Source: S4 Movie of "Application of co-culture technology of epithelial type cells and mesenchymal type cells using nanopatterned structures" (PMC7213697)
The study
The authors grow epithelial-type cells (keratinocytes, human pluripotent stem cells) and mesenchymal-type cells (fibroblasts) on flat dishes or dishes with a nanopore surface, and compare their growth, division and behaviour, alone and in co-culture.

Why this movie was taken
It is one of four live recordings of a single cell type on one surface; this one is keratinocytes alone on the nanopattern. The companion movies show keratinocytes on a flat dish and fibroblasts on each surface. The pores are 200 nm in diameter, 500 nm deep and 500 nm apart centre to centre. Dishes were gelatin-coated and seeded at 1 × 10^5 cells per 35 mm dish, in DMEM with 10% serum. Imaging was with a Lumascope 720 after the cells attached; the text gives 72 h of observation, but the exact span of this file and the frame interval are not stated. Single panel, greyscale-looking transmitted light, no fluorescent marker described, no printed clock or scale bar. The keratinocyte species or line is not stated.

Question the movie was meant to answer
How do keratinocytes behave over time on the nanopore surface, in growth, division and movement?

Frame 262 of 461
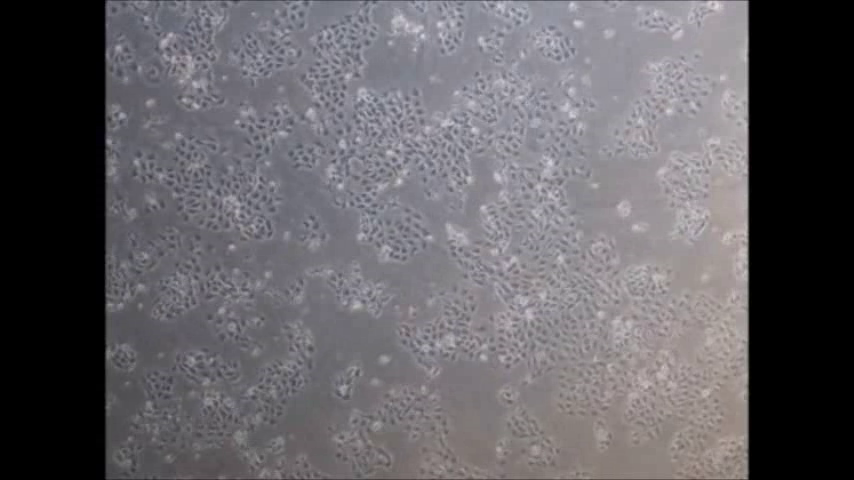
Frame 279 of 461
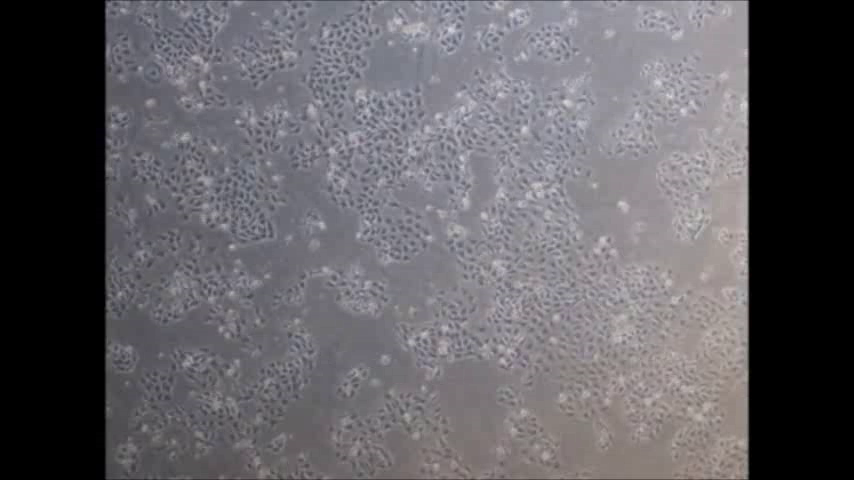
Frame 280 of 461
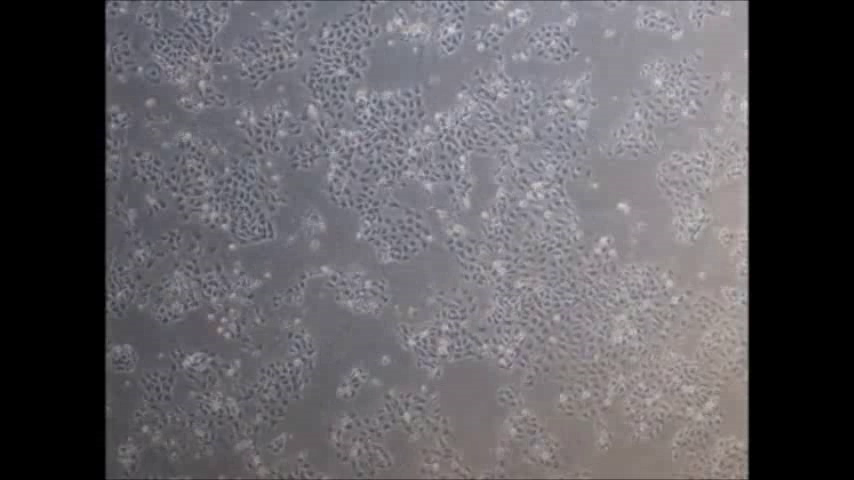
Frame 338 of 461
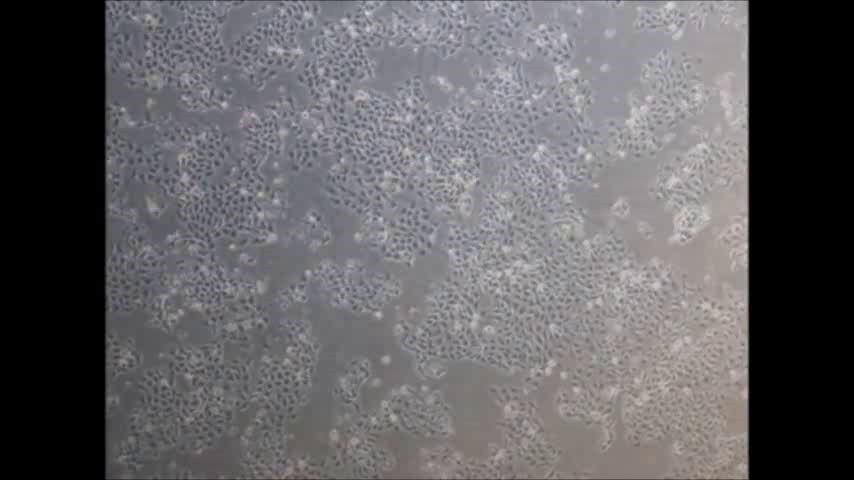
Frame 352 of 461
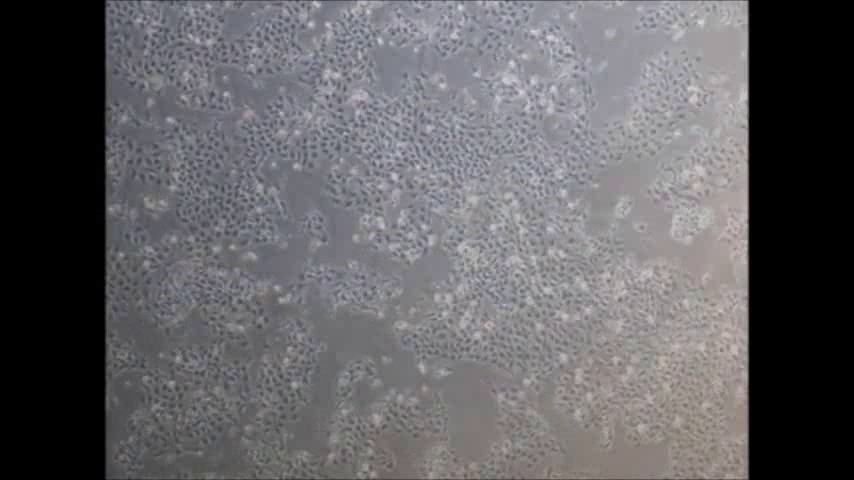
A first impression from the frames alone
A zone of bright, thickened cells seems to travel down through the joined sheet and leave flat cells behind it. Seen in the sampled close-ups: bright, thick cells are most obvious near the upper part of the central sheet at frame 288. They lie lower at 301 and 314, lower still at 327-338, and on the broad island at 352-366. By 352 the upper-centre cells look flat and closely packed again. The notes treated thick and flat states as separate local, reversible events; this ordered sequence could instead be one event passing from cell to cell. Established: epithelial monolayers can carry mechanical and signalling waves. Inference: cadherin-coupled contraction, or a wave of transient rounding, may cross the sheet soon after it becomes continuous. Unrelated local events sampled in a suggestive order remain possible, because the zone is patchy and other bright groups lie off its path.

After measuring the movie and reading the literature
Bright patches step down one keratinocyte lobe
In one lobe of one sheet of skin cells, three bright patches appeared one after another, each lower than the last, but they did not form a continuous wave across the sheet, and a chance ordering of separate local events is not excluded.

The test that mattered most came out against a wave crossing the sheet. A continuous sloped band should run from the upper margin to the broad island. Instead it slopes for about 45 pixels, breaks, and gives way to separate patches whose peaks are out of order; the island end was already bright at frames 286-320. Across the movie, 7 of 20 time-shuffled versions contain an equally strong band, and bands run in all directions, downward least often.

The upper part of the observation is real as a sequence, counted once in one lobe. Brightness peaks at frame 295 near the upper edge, 301-303 a little lower and 331 about 60 pixels, roughly six cell rows, down. The upper cells then look flat and evenly packed. Drift is small and two of three bare patches stay flat; repeated frames and frozen blocks blur timing by a few frames. Even here order is imperfect: the lowest spot had an earlier, weaker bright spell at 304-309, and the upper spots were bright together much earlier, around 135-175.

Is this the same cells moving, or new cells turning bright? Probably both. Cells starting near the upper edge moved down about 9-18 pixels by frame 322. Following them removes the early slope in one of three columns but not in the other two. These columns are neighbours, so they are one event, and the measure has no shuffled control. Single bright streaks mostly move no faster than nearby cells, which fits discrete patches better than a smooth wave.

Within its own region the sequence is uncommon (p=0.007 to 0.026), but that region was chosen because it looked suggestive. I rate stepwise local brightening, partly carried by cells, at 45%, and independent rounding in a chance order at 40%. Thickness, crowding, cadherin coupling, myosin and ERK are all untested; visible cell counts do not show crowding consistently. The flat-dish keratinocyte movie gives no established repeat (best band exceeded by 1 of 15 shuffles), and there is no evidence of a nanopore effect.

The paper reports growth and division only, and Fig 1 does not plot this. The nearest paper opened, PMC5990758, shows long-range velocity waves in MDCK sheets. What might be new is only a short, broken sequence in one keratinocyte lobe. A nuclear label, finer sampling and more lobes would separate relay from chance.

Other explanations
1) Independent local rounding in a suggestive order. For: 7 of 20 shuffles match it, bands run in all directions, the lobe also brightened earlier without clear order. Against: regional p 0.007-0.026 (region chosen after it looked suggestive) and slope in cell-following coordinates. About 40%.
2) Pure transport of a bright clump by moving cells. For: parallel bright and dark streaks, near-zero early slope at x=428. Against: remaining slope at x=438 and 448. About 9%; tracking in compressed video is imperfect.
3) One contraction or signalling wave crossing the joined sheet. For: upper three steps only. Against: broken kymograph, out-of-order lower peaks, no preferred direction. About 4%.
4) Illumination, drift or codec. For: abrupt patch edges, frozen blocks. Against: small drift, two of three bare patches flat, freezes mostly 2-3 frames. About 2%.

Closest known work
PMC5990758 (opened in part), nearest: MDCK monolayers; velocity waves travel backwards from a free front at about 10 um/min, with small density waves. Same: a change passing through a sheet relative to its cells. Differs: repeated long-range waves in measured velocity fields over many strips; here one short broken sequence in brightness.
PMC6904747 (opened in part): optical flow of human keratinocyte colonies. Same: cell type, label-free. Differs: reports motion speed; no travelling bright zone in the passages read.
PMC8548211 (abstract only): ERK activation waves relayed by EGFR ligands. Differs: reporter-based.
PMC5390311 (abstract only): actomyosin and contact inhibition in confluent keratinocytes. Differs: no propagation in the abstract.
Left as new: only the possible stepwise brightening seen in this one lobe.

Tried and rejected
Following the bright maximum locked on to static patches. Whole-pixel flow missed sub-pixel motion; sub-pixel tracking recovered a known shift and showed mixed motion, including upward on the right of the lobe. One scan returned no output and one script failed. The rank correlation along the path (0.80) is not used: the path was drawn after seeing the data. Not run: optical-flow divergence, a shuffled control for the cell-following slope, and cell-following for other bands. Cannot be run here: myosin or ERK reporters and inhibitors.

